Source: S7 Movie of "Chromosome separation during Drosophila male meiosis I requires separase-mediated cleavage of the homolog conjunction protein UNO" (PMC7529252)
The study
In Drosophila males, homologous chromosomes are held together as pairs before meiosis I without crossing over. The authors study UNO, a protein they found co-purifying with known proteins of this linkage, and ask what it does in spermatocytes.

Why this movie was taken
It shows one live spermatocyte, released from a dissected testis, going through meiosis I. It lacks endogenous UNO (uno null mutant) and instead expresses UNOnc-EGFP, a version with mutations in a candidate cleavage site for the protease separase. Magenta is His2Av-mRFP (histone, chromatin); green is UNOnc-EGFP. Spinning disc confocal, maximum projection of 45 planes 0.5 µm apart, every 45 s, drift corrected. The same sequence plays three times, the clock running from 0:00:00 to 1:26:15 (h:min:s): first with green set to avoid saturating the strongest signal, then with green enhanced to show weak signals, then the enhanced green alone in grey. Scale bar 2 µm.

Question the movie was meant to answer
How do the chromosomes and the UNOnc-EGFP signal behave during meiosis I in this cell?

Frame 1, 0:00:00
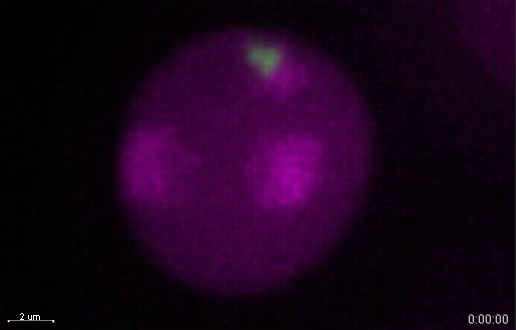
This primary spermatocyte must keep each homologous pair linked until anaphase I without crossovers or the chiasmata they create. From other work, fly males use dedicated linker proteins such as SNM and MNM instead, with Teflon also needed for autosomes. X and Y pair mainly through their rDNA, where these proteins concentrate. The linkage lets paired centromeres be pulled toward opposite poles under tension, but must then be released. Separase, freed when the APC/C triggers securin destruction, cuts cohesin at anaphase onset; the experiment asks whether it must also cut UNO. Because this cell has only UNOnc-EGFP, the movie can show whether the altered protein supports pairing and whether homologs then come apart.

The cell is now in late prophase I, before nuclear envelope breakdown: unincorporated His2Av-mRFP still fills a sharply bounded nucleus about 11 µm across. Chromatin occupies three well-separated territories with soft, uneven edges, so condensation is incomplete. The two large masses are probably the second and third chromosome bivalents. The smaller one at the nuclear periphery is probably the XY pair, because UNOnc-EGFP is concentrated beside it, as expected for the rDNA/nucleolar pairing region. The mutated protein therefore appears able to localize. Weaker autosomal UNOnc could be missed at this display setting.

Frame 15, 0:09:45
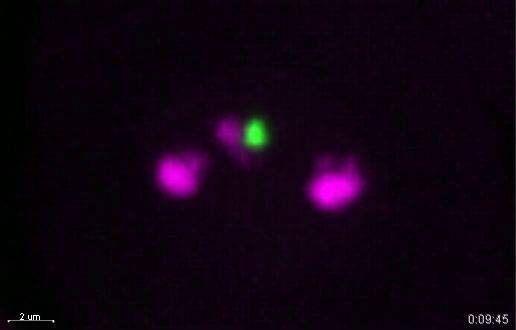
The spermatocyte enters prometaphase I. Between about 1.5 and 3.5 min, soluble His2Av-mRFP abruptly leaves the nucleus, showing that the nuclear envelope has lost its barrier function, presumably through Cdk1 activity. In other work on fly spermatocytes, membrane layers persist around the nuclear region, so this reports permeability rather than complete envelope removal.

The chromosomes then condense more gradually, the two large bivalents shrinking into dense, bright masses with fainter projections. UNOnc-EGFP also draws into a smaller, brighter spot; compaction of the XY pairing region could explain this without new protein loading.

The putative XY bivalent turns, its UNOnc spot switching sides relative to the chromatin, and after about 8 min it moves inward between the autosomes. Spindle microtubules are probably beginning to capture and reorient its kinetochores. Three chromatin groups persist with no obvious splitting, consistent with UNOnc supporting pairing, although biorientation under tension has yet to test this.

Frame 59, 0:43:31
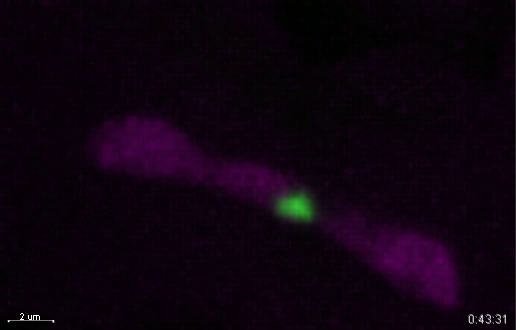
The spermatocyte has passed through metaphase I and anaphase into early telophase, but part of its chromatin has not come apart. By about 21 min the bivalents congress into one compact group with UNOnc-EGFP on its flank. At 27 min chromatin lies on both sides of the spot, as expected if X and Y centromeres pull against a shared UNOnc-rich pairing site.

Anaphase begins near 28.5 min: the chromatin ends spread from about 5 to 16 µm apart within 8 min; presumably the APC/C has activated separase. UNOnc is drawn out lengthwise at 28-30 min but stays one spot midway, with some chromatin lagging beside it. It blurs to under half its brightness at 31.5-32 min and recovers fully by 34 min, so it probably left the imaged depth; cleaved protein would not return so fast. In other work, wild-type conjunction foci vanish as homologs separate (PMC7529219).

By 43.5 min the polar masses are about 13 µm apart and taper into a bridge centred on UNOnc, their smooth histone signal suggesting decondensation in telophase. From about 35 min a notch without soluble His2Av-mRFP, probably a cleavage furrow, cuts into one side of the cell to within about 5 µm of the bridge. Persistent UNOnc probably holds the sex chromosomes together, though weak autosomal UNOnc could contribute.

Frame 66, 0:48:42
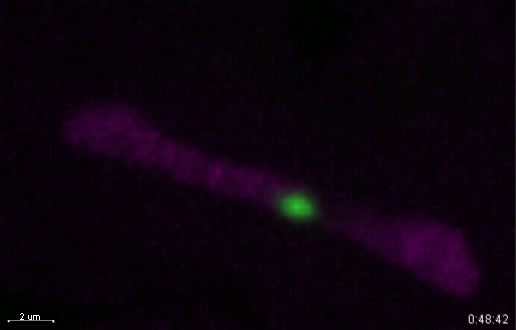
The cell keeps elongating in telophase I without resolving its chromosome linkage. The outer ends of the chromatin, measured across both daughter sets, move from about 17.5 to nearly 20 µm apart in 5 min, and both move away from the UNOnc-EGFP spot, so late spindle elongation is probably still pushing the poles apart.

UNOnc remains one compact spot of similar size and brightness, with no sister spot following either chromatin mass. If separase was activated at anaphase onset, as is usual, this linkage has outlasted it by about 20 min. The chromatin yields instead: the distinct lump beside UNOnc on one side stretches and merges into a more even strand, and that side's polar mass narrows. The other arm grows fainter near the spot, possibly because X and Y contribute differently.

The polar chromatin shows no steady dimming; its signal rises and falls by up to a fifth between frames, as expected when parts tilt in depth. The notch without soluble His2Av-mRFP stays about 5-6 µm from UNOnc and no longer advances. If it is a cleavage furrow, it has stalled over the bridge, though no membrane marker proves this.

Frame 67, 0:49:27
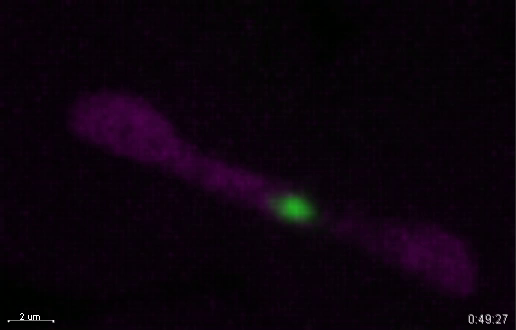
The linkage holds with no measurable further stretch: the outer chromatin ends stay about 19-20 µm apart over these 45 s, and UNOnc-EGFP remains a single unsplit spot between the daughter sets. One interval is too short to say that spindle elongation has paused, because the ends normally jitter by a few tenths of a micron.

Both daughter sets change appearance at once. The one with the thicker bridge arm goes from a tapered wedge to a broader, rounded club with a clearer neck where the bridge begins. The opposite set becomes narrower and loses about a quarter of its brightness. Because one widens as the other fades, the simplest reading is that the whole linked structure has tilted or rolled in depth. A reforming nucleus rounding up, or chromatin recoiling from the bridge as tension drops, remains possible for the first set.

Histone signal is very weak next to UNOnc on the dimmer side, so that arm is either thinly stretched or broken; part of its faintness now comes from the same fading, and continuity cannot be judged here.

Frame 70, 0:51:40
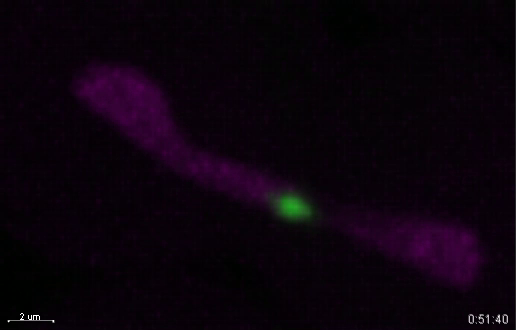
The daughter chromatin sets now pivot around a linkage that still does not release. Over about 2 min the set with the thicker bridge arm swings aside, progressively from frame to frame, its own long axis turning by some 15° and bending its chromatin where the polar mass meets the bridge. The stretch next to UNOnc-EGFP keeps nearly its old direction, and the opposite set tilts slightly to the same side. Because the angle between the parts changes, whole-cell rotation in plane cannot explain it. The outer ends remain about 19-20 µm apart, so the poles are probably being repositioned by spindle bending or cell-shape change rather than pushed much farther apart.

A second notch without soluble His2Av-mRFP now reaches within about 3.5 µm of UNOnc from the flank opposite the first, which has begun to draw back. A cleavage furrow pressing from both sides could confine the middle of the bridge, but its uneven advance suggests it is not closing, and no membrane marker confirms it.

UNOnc stays a single, undivided spot. Faint histone signal tapers toward it from the weaker arm, slightly favouring a thin, intact strand. The swinging mass has not kept rounding up, so its earlier broadening now looks more like rotation than nuclear rounding.

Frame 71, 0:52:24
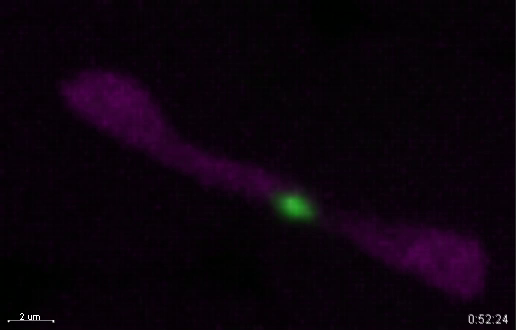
The linked chromatin stays stretched to near its limit, and the swing seen over the last minutes eases slightly. In 45 s the polar mass with the thicker bridge arm turns back by about 6°, much less than it had swung, while the opposite set tilts a few degrees the other way; the bend where mass meets bridge barely opens. One small step cannot show whether the swing is reversing or only wavering, and tilt in depth could account for some of it.

The outer ends are now a little over 20 µm apart, roughly 0.5-1 µm farther than before, and both lie farther from UNOnc-EGFP. Late spindle elongation is therefore probably still pulling on both arms, although the opposite set also brightens as it comes back into better view, which may exaggerate its share.

UNOnc stays one compact spot with chromatin drawn away on both sides, so the renewed extension neither splits the linkage nor carries it toward one pole. Histone signal still fades to a faint taper beside it in the weaker arm, with no retraction. A thin intact strand remains more likely than a break, though unproven.

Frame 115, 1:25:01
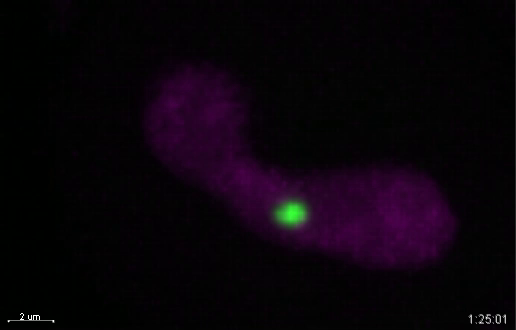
Spindle forces have apparently faded and the linked daughter sets are re-forming as interphase-like nuclei that were never separated. The outer chromatin ends draw back from about 20 to 15 µm, gradually from 0:57 onward, as both polar masses broaden from roughly 2.5 to more than 4 µm. Their His2Av-mRFP becomes smoother but not dimmer: the signal summed over the linked sets rises about 1.6-fold by 1:08 and then levels off, while the cytoplasmic signal falls by almost half. Import of histone through a resealed nuclear envelope, with swelling and decondensation, fits this best; bleaching would only mask it.

The formerly faint arm fills in first: by about 1:03-1:08 its chromatin reaches UNOnc-EGFP, and by the end the two sets form one dumbbell with its neck just to the other side of the spot. This makes the thin-strand reading more likely than a break, although overlap in projection remains possible. The notches in the soluble histone signal retreat by about 0:55 on one flank and 1:00 on the other, so a furrow probably began, failed and relaxed, leaving both sets in one cell. A shared nuclear envelope is plausible but not labelled.

UNOnc, slightly elongated earlier, rounds up as if relieved of tension, but stays bright and unsplit more than 50 min after anaphase onset. Meiotic exit thus proceeds without dissolving the UNOnc-rich linkage.

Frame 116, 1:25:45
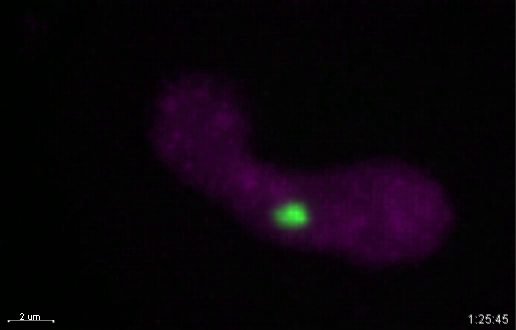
The linked daughter chromatin sets stay in the same late state, with no sign of a delayed release. UNOnc-EGFP remains one bright, undivided spot beside the neck. Its outline is slightly more flattened and irregular than 45 s earlier, but no second focus moves away, so this is not evidence of splitting.

The His2Av-mRFP dumbbell stays continuous, and its neck neither thins nor breaks, so nothing here suggests that a furrow is cutting through. The outer ends may sit about half a micron closer, mostly at the free end of the set with the longer arm. That fits the slow recoil already seen, but with such dim, soft edges it is close to the measurement error. A few faint histone foci in that set could be heterochromatin in decondensed chromatin, or just noise.

With the spindle's pull apparently gone, mechanical force is unlikely to break the linkage now. Its persistence fits cleavage-resistant UNOnc, though the movie does not measure cleavage.

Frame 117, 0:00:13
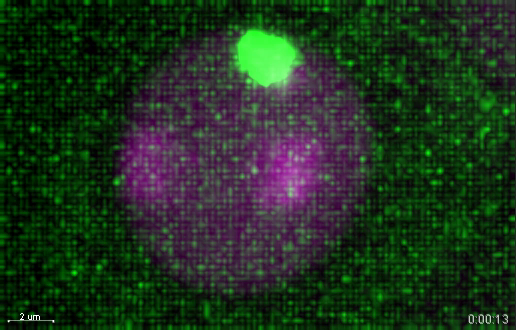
The sequence has restarted with UNOnc-EGFP enhanced, so this is the same late-prophase spermatocyte before nuclear envelope breakdown, not a response of the linked daughter nuclei. Soluble His2Av-mRFP again fills the intact nucleus around the two large, softly condensed bivalents.

The useful new question is whether UNOnc also sits on the autosomes, as would be expected if it helps link them too; in other work, SNM and MNM are found there as well as at the XY pair. Specks overlie the autosomal territories, a few of them fairly bright over one bivalent, but similar specks are scattered through the nucleus and cytoplasm. In a single frame these could be noise, so only foci that persist and travel with a bivalent would count.

UNOnc remains overwhelmingly concentrated at the putative XY pairing region at the nuclear edge. Its larger apparent size, about 2.5 µm, is partly saturation and hides the adjoining chromatin. The nucleoplasm shows no clear UNOnc excess over the cytoplasm, so any free nuclear pool is probably small, although cytoplasmic autofluorescence may mask it.

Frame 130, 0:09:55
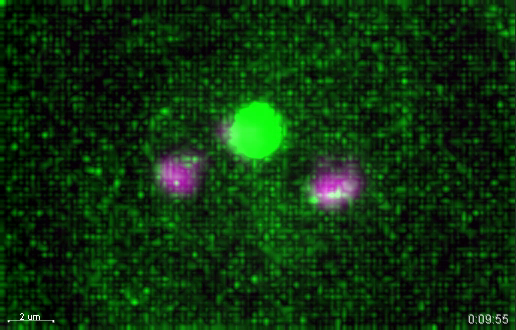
The autosomes now appear to carry UNOnc-EGFP too, meeting the test set earlier: foci that persist and travel with a bivalent. As prometaphase begins, a focus stands out at one end of one autosomal bivalent by about 3 min. It is there again at about 7 and 8.5 min as the chromatin moves and compacts, and by 9:55 there is a bright short band plus a smaller focus at the chromatin edge. Condensation could gather previously dispersed UNOnc into visible foci, although new loading is possible. The other bivalent shows only a weak speck, so its UNOnc remains uncertain. Autosomal signal is far below that at the putative XY site, but it fits a role in linking autosomes as well.

The XY-associated UNOnc mass becomes pointed toward the cell interior at about 7-8.5 min, then rounds up as it moves inward. Spindle capture may briefly have stretched the pairing region, though saturation hides its internal structure.

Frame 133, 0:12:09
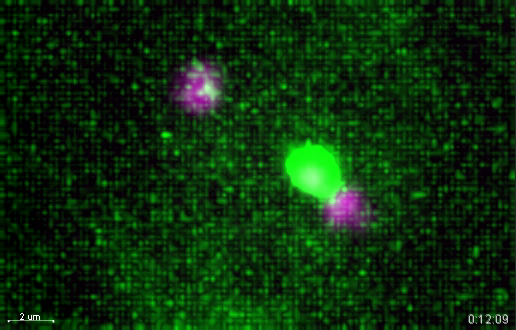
The bivalents are in vigorous prometaphase motion, with no stable alignment yet. The two autosomal masses close from about 7 to 3.5 µm apart within 45 s, beside the XY-associated UNOnc-EGFP, then separate to roughly 5 and 8.5 µm. Whole-cell rotation in plane cannot change that spacing, though movement in depth may contribute. Probably kinetochores are capturing microtubules and being pulled toward one pole or the other; in other work, tracked fly spermatocyte bivalents jump like this but re-orient rarely, about once per cell, before stable biorientation (PMC5957430). Each autosomal mass stays whole, so the homolog linkage survives these pulls.

One mass again carries a clear UNOnc patch, most likely the bivalent that had the short band, supporting autosomal UNOnc; such large jumps leave its identity slightly uncertain. The other remains unconvincing. A separate focus just off chromatin at 10:40 and another isolated one now could mark the tiny fourth-chromosome bivalent, but may be noise.

The XY UNOnc mass points toward the nearby autosome at 10:40, rounds up, then elongates again, fitting intermittent tension.

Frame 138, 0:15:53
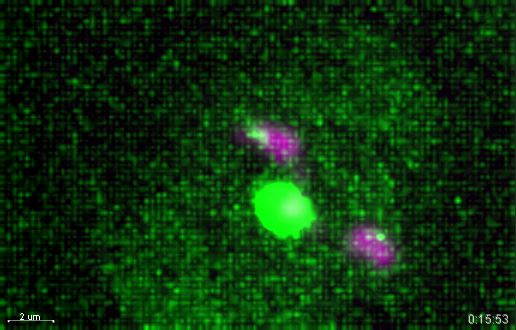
The bivalents are moving from large swings toward alignment, probably because their kinetochores are gaining attachments to both poles. The outlying autosome first drifts a little farther out. At 13:39 its rounded mass stretches into two lobes, the fainter one pointing inward, and by 14:24 it has moved about 4 µm toward the XY site. A new attachment to the far pole could produce this order. The other autosome touches the XY site at 13:39, then separates. By 15:53 both autosomes are elongated nearly parallel, as expected under tension along a shared spindle axis, though alignment is incomplete.

XY chromatin shifts around its unsplit UNOnc-EGFP mass, suggesting continued reorientation.

UNOnc remains recognizable on the inward-moving autosome, fading at 13:39-14:24, when its histone signal is also weak, and clear again by 15:53. It now lies between dense chromatin and a fainter tail, compatible with a linkage under tension. The other autosome shows a sharp focus now and one at its edge at 12:54, still tentative. The isolated focus at 12:09 does not persist, weakening the fourth-chromosome interpretation.

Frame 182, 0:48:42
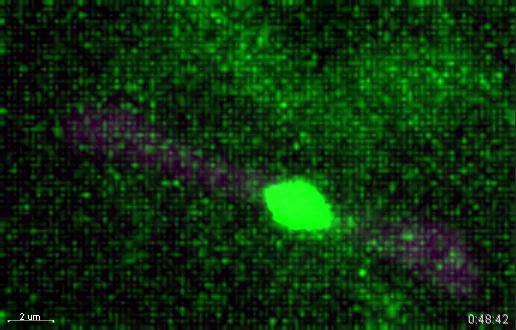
The spermatocyte goes from alignment through anaphase to a stretched telophase I, and the enhanced signal helps ask which linkage holds the daughter sets together. The UNOnc-EGFP mass stays undivided throughout. Already oval at metaphase, about 2.8 × 2.2 µm, it becomes lemon-shaped along the bridge, reaching about 3.3 × 2.2 µm by 46-48 min, as expected of a linkage under tension from both sides. Poleward movement is fastest between about 28 and 36 min.

No chain of UNOnc runs along the histone-positive bridge arms, so the bulk linkage is probably still the XY site. Two small foci nevertheless travel with one daughter set, the one on the weaker arm: they lie about 3 and 5 µm from the main mass at 33 min and about 5 and 7 µm at 43-48 min, keeping their order. This coherent poleward movement makes them probably UNOnc remaining on autosomes rather than noise. The other set has no such lasting pair.

The diffuse signal, probably cytoplasmic, has a smooth dome at 32-37 min, dips above the bridge from about 40 min and forms a deeper V by 48:42. With the matching notch in soluble His2Av-mRFP, this suggests furrowing, at least on this side, though only a membrane marker could establish it.

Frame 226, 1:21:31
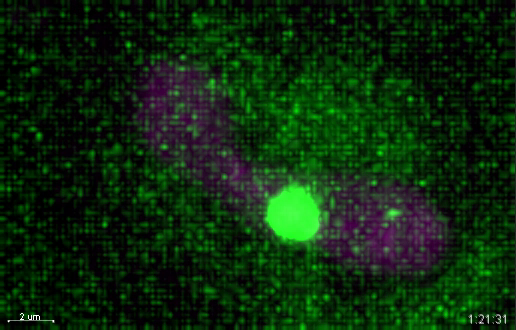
As spindle pull fades, the XY linkage relaxes without coming apart. UNOnc-EGFP still has a pointed tip aimed along the weaker bridge arm at 0:54-1:00, then rounds up from about 3.2 × 2.1 µm to 2.4-2.5 × 2.2 µm, while that arm's chromatin fills in beside it. The tip suggests this side was carrying tension, further favouring a thin, intact strand over a break.

The daughter set on the weaker arm keeps its small UNOnc foci. Two are present until about 0:57; one is then followed to 1:21, drawing in from about 6.5 to 4 µm from the main mass as the chromatin recoils. It was not seen budding off, and it moves with the re-forming nucleus. Probably some UNOnc persists on an autosome. Absence of a lasting counterpart in the other set could mean the protein stayed with one homolog, or that an autosomal pair, perhaps the tiny fourth, went unseparated to one pole.

The diffuse cytoplasmic signal first divides more fully, into two clouds on either side of the bridge's midpoint by 0:53-1:04, then rejoins from about 1:07 and bulges over the bridge. The furrow, if that is what it was, therefore probably regressed.

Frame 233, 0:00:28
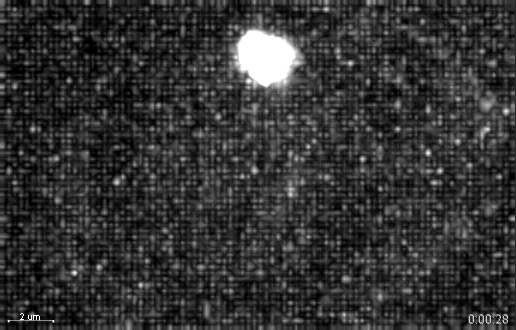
The XY linkage survives to the end of the recording: at 1:26:00 UNOnc-EGFP is still one mass between continuous daughter chromatin sets, more than 55 min after anaphase onset. Its outline becomes slightly wider and more angular, but no second focus moves away, so the movie ends with the homologs unreleased. The small focus in the daughter set on the formerly weaker arm is still there at about 1:22-1:24, some 4.5-5 µm from the main mass, and only becomes uncertain in the last minute. Persistent autosomal UNOnc is its likeliest source.

The sequence has now restarted in late prophase I with UNOnc alone, so this is not a new response. UNOnc again dominates at the putative XY site, and no nuclear outline emerges from the background, consistent with little free nuclear protein. A faint cluster about 6 µm from the XY site lies where one of the large autosomal territories sits at this stage, so it could be dispersed autosomal UNOnc, but chromatin is not displayed here. Faint rounded bodies well outside the expected nucleus, perhaps autofluorescent organelles, show that not every focus marks a chromosome.

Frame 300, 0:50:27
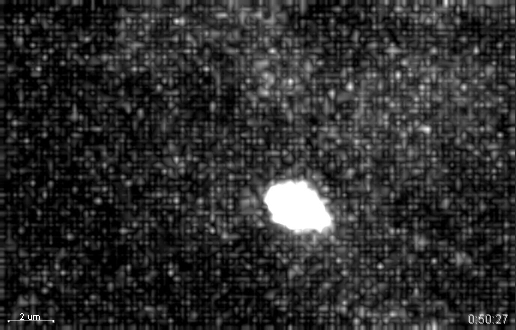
The XY linkage is carried through anaphase and stretched in telophase I rather than dissolved. UNOnc-EGFP remains one undivided mass, about 2.5-2.7 µm across in late prophase, 2.8-2.9 × 2.2 µm from prometaphase to 42 min, and about 3.2 × 2.1 µm at 46-50 min, with one end drawn to a blunt point. Most of the late lengthening thus comes as the daughter sets reach their greatest spacing, so tension from the two sets is the likeliest cause, although saturation hides any internal rearrangement.

With histone signal removed, the bridge shows no chain of UNOnc beyond a faint smear beside the blunter end, near the noise. Two small foci can be followed from about 33 to 50 min on the pointed side, moving from roughly 3 and 5 µm to 5.5 and 7.5 µm from the mass. They travel outward like the daughter chromatin there, so autosomal UNOnc that outlasts anaphase is probable; the faint late-prophase cluster cannot be linked to them.

The diffuse, probably cytoplasmic, signal dips in line with UNOnc from about 40 min, and the dip deepens into a V by 49-50 min. A furrow has probably begun there; without a membrane marker this is a guess.

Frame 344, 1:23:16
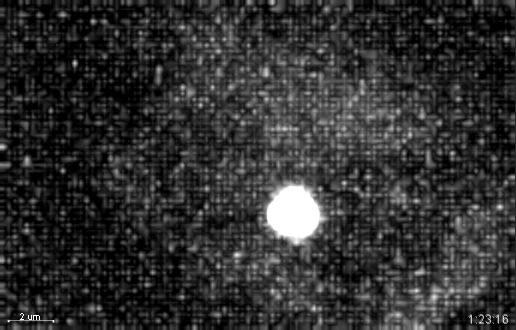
The XY linkage sheds its tension but not its connection. UNOnc-EGFP relaxes from about 3.2 × 2.1 µm to a nearly round 2.3-2.4 µm without dividing. The relaxation is slow: the tip toward the formerly weaker arm blunts by 1:01, a small remnant lasts to about 1:07, and the mass is essentially round from 1:12. This fits fading spindle pull on a cohesive, protein-rich pairing site. The slightly smaller area could be compaction or bleaching and is not evidence of cleavage.

A smaller focus on that same side is present throughout, though faint in single frames. Its distance from the main mass falls from about 6 µm near 1:00 to just under 4 µm at 1:17, then lengthens to about 5 µm by 1:22, as expected if it is carried by daughter chromatin that first recoils and then changes shape. It is therefore probably autosomal UNOnc, although an autofluorescent organelle trapped beside the nucleus remains possible. It never visibly buds from the XY mass, so it does not indicate release.

The diffuse signal divides into two clouds flanking the bridge until about 1:04 and then merges again, consistent with a furrow that failed.

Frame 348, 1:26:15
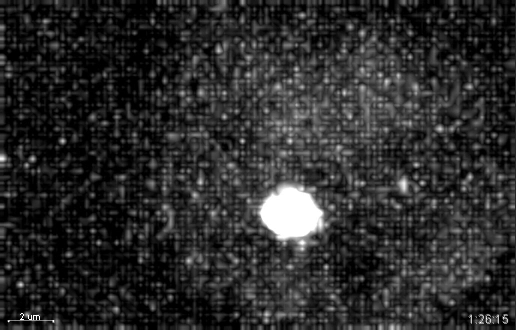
The XY linkage is still intact when the recording ends. Its UNOnc-EGFP mass keeps the nearly round form it has held, about 2.5 × 2.2 µm, until about 1:24:45; only in the last two frames does it widen, to about 2.7-2.8 µm, while its other dimension changes little. It gains small angular corners, yet no waist forms and no sister focus moves off. Two frames are too few to call this a lasting change: decondensing chromatin or cell-shape change may be gently deforming the pairing site, or it may be rotating so that a longer side comes into view; saturation hides any internal rearrangement.

A small focus lies about 4.5 µm from the mass at 1:24:01 and about 5 µm away at 1:26:15. It is weak by now, but its position fits the focus followed on this side before, so it is probably the same body and may be autosomal UNOnc.

Thus pairing-site UNOnc outlasts anaphase onset by more than 55 min in this cell. That fits a need for UNO cleavage to release the homologs; in other work, cleaving an engineered UNO at this site was enough to dissolve conjunction (PMC9767379).

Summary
Fly male homologs stay paired through linker proteins instead of crossovers, and this linkage must dissolve at anaphase I. In late prophase (0:00), UNOnc-EGFP concentrates at one mass beside the smallest chromatin territory, probably the XY pairing site. Soluble His2Av-mRFP leaves the nucleus at about 1.5-3.5 min, reporting envelope permeabilization, and the bivalents then condense. They swing until about 16 min, staying whole under apparent spindle pulls, and congress by about 21 min.

Chromatin moves poleward from about 28.5 min, yet UNOnc stays as one unsplit mass between the daughter sets; a dip in its brightness at 31.5-33 min reverses fully and is probably movement out of the imaged depth. The chromatin stretches into a bridge, reaching about 20 µm end to end at 49-53 min, and the UNOnc mass is drawn out along it. From about 57 min spindle force apparently fades. The chromatin recoils to about 15 µm, broadens and gains His2Av-mRFP as if nuclei re-form and import histone, and remains a continuous dumbbell. UNOnc rounds up and is still undivided at 1:26:15.

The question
The movie answers the descriptive question clearly: the bivalents condense, align and enter anaphase, but a chromatin bridge centred on UNOnc-EGFP persists. The 0:51:40 frame shows the stretched bridge, 1:21:31 the recoiled, still-linked sets, and 1:26:15 the unsplit UNOnc. Weak autosomal UNOnc is probable in prometaphase (about 3-16 min), and small foci carried by one daughter set from about 33 to 84 min suggest that some of it also outlasts anaphase.

It answers the mechanistic question only partly alone. UNOnc outlasting anaphase onset by more than 55 min fits a need for separase to cleave UNO, but this is one cell, cleavage is not measured, and the XY identity is inferred. The study's other movies supply comparisons: wild-type UNO-EGFP fades within about 2 min as the last chromosomes part (S2), while it persists on bridged chromatin when separase is depleted (S6). In a second UNOnc cell (S8) the sets stay joined at a neck away from the main mass, so autosomal links may also hold.

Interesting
1. The bridge arms differ. One thins almost to invisibility at 49-52 min, partly because that set dips in depth, then fills in by about 1:03-1:08, making breakage unlikely. X and Y may differ in stretchability or in where UNOnc anchors them. The asymmetry is clear, its cause a guess; X- and Y-specific DNA probes would test it.

2. The UNOnc mass lengthens under apparent tension, then rounds over roughly 20 min. This could be slow relaxation of a cohesive protein assembly, or simply fading spindle pull. Confidence in the shape change is high, in material properties low. In other work, UNO at this site in spermatocytes before division exchanges only slowly and partly after bleaching (PMC9767379). Cutting one arm by laser and timing the recoil would separate these.

3. Meiotic exit continues despite the bridge, but division apparently fails. Notches without soluble histone cut in from both flanks at about 35-60 min, and the diffuse UNOnc-channel signal parts into two clouds by 53-64 min; both then reverse, leaving the linked sets in one cell. A furrow that regressed is likely, not certain; membrane, myosin and nuclear-envelope markers would show whether cytokinesis fails and whether one envelope encloses both sets.

